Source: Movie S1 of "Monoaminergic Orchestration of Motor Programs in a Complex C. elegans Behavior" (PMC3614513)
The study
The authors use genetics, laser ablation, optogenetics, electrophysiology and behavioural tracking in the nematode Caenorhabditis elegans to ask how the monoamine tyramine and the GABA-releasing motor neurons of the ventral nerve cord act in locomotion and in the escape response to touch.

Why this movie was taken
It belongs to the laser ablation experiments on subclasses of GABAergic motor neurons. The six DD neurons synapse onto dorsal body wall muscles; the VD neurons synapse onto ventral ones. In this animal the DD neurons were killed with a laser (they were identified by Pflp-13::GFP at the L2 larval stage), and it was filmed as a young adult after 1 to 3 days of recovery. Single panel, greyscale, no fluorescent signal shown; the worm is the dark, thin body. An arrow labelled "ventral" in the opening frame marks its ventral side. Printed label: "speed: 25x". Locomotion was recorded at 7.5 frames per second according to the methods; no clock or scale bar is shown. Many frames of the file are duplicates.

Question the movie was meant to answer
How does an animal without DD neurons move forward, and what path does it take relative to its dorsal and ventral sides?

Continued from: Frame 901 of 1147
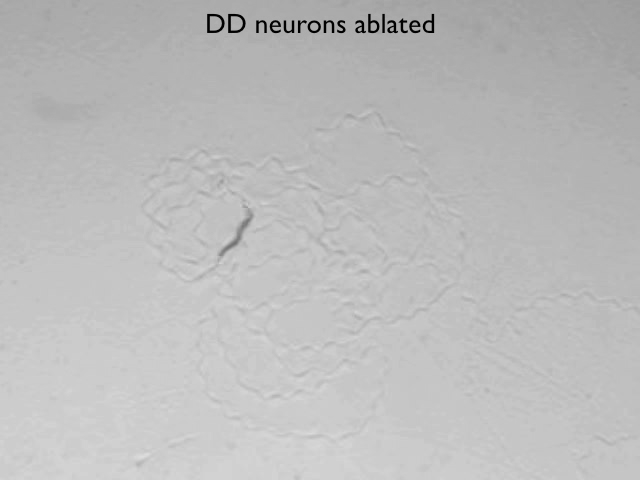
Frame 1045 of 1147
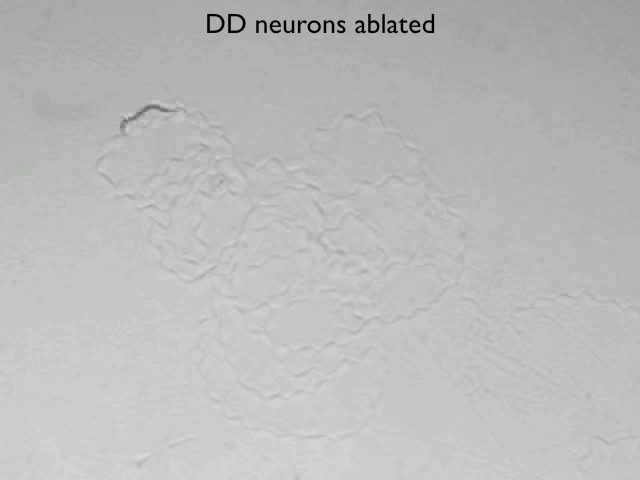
The worm without DD neurons leaves its tight loops, yet keeps turning toward the same, presumed dorsal, side. Its heading swings by about 500 degrees over roughly seven to eight body lengths, with no visible reversal. It crosses the old tracks rather than following the inward-curving groove its head had met, so that groove did not guide its path for long. The first circle, about two body lengths wide, lies partly on unmarked agar; the second pass runs beside the first and could have been guided by it.

The bias varies in strength. The worm turns gently on the way out, then sharply at the far edge, where the trunk forms one deep bend open to the interior before S-shaped bends return. If that side is dorsal, trunk dorsal muscle without DD-mediated relaxation probably contracts too strongly or too long there, although a head steering command would look alike. Crawling regains speed after the earlier slowing while turning persists, so slow movement is not what causes the circling.

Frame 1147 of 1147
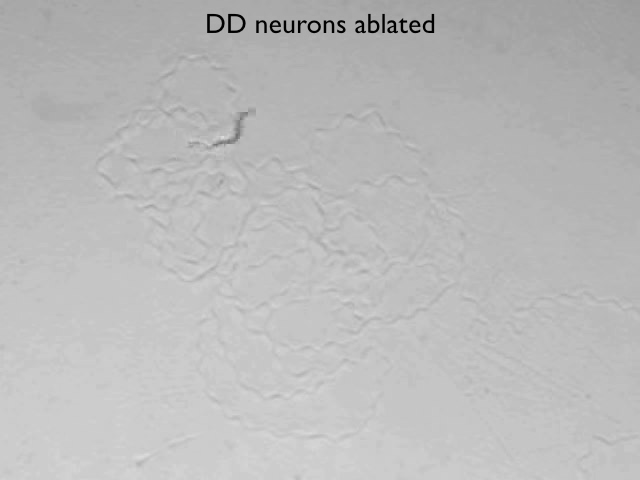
The worm without DD neurons ends the movie still circling toward the same, presumed dorsal, side while crawling forward. Its heading turns through about 550 degrees over five to six body lengths, with no visible reversal. It first cuts inside its latest circle, then crosses the old tracks and makes a tighter loop, little more than one body length wide. The far part of that loop lies on unmarked agar, so grooves did not impose it.

At that outer edge the front of the body folds almost at a right angle toward the interior, yet a final outward head bend shows that the opposite muscles still contract. Average pace stays fairly even, so propulsion remains intact.

Across the movie, forward turning returns to the same side after every reversal, even after ventral reorientations. Measured over all forward crawling, the front fifth of the body bends about equally to both sides, whereas behind the front quarter dorsal bends outweigh ventral ones. That is the region DD neurons supply, so lost dorsal relaxation explains the circling better than biased head steering, though one animal cannot exclude it. The study's VD-ablated animal circles the opposite way, with its ventral side inward, as expected if each class relaxes its own side.

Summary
In *C. elegans*, cholinergic motor neurons contract muscle on one side while GABA neurons relax the other (known from other work). Without DD cells, dorsal muscle lacks this relaxation, whereas ventral muscle keeps its VD input. The worm began on a curved track with its ventral side outward (frame 1), then crawled a full dorsal circle by frame 181 and most of another by frame 301. At frames 385–401 it reversed briefly, turned ventrally by about 150 degrees and left the loops head first, but it was curving dorsally again by frames 460–475. After about one and a half more turns it reversed at frames 599–617, crept forward, and reversed again at 641–651. A deep ventral turn by frame 660 led into its fastest run. From then to the end it looped dorsally without reversing, with some circles little more than one body length wide (frames 850 and 1147). Bends to both sides travelled along the body throughout. The remaining circuit therefore sustains forward and backward waves, while missing dorsal relaxation probably biases each forward cycle.

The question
Without DD neurons, this animal crawls forward with coordinated alternating bends but follows repeated loops toward its dorsal side, keeping its ventral side outward. The movie answers clearly for the path. The arrow in frame 1 and the continuous turning through frames 112, 181 and 301 show the direction; frames 597, 850 and 1147 show that it persists, and every uninterrupted forward stretch measured turned the same way. After the first reversal the side is inferred, although a roll should have reversed the turning direction, and it did not. The cause is answered partly. The front fifth of the body bends about equally to both sides while the trunk behind it bends more dorsally, which favours trunk muscle disinhibition over biased head steering. The study's VD-ablated animal circles the opposite way, toward its ventral side. One animal without a mock-ablated control or muscle recordings still cannot prove the mechanism.

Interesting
First, both large reorientations after reversals went ventrally (frames 385–411 and 641–660), against the forward bias. In intact worms large turns are also biased ventrally (PMC5030097), so the turning circuit probably overrides the imbalance. Confidence is high for the direction but low for the mechanism, from two events; comparing turns after evoked reversals in DD-ablated, VD-ablated and mock-ablated worms, with muscle calcium imaging, would test it.

Second, turning grows with distance crawled, and slows when crawling slows (frames 850–895), suggesting that bias accumulates per undulation rather than over time. Confidence is moderate because turning per body length still varied, from about 30 to 120 degrees; measuring heading change per cycle across speeds, with optogenetic slowing, would test it.

Third, head bending stays nearly balanced while the trunk is biased dorsally, and loop size varies from about two body lengths to little more than one. Head circuits or sensory input may modulate a trunk imbalance. Confidence is fairly high for the pattern in this animal but low for what modulates it; silencing DD neurons in chosen body segments, while imaging head and trunk muscle calcium, would test it.

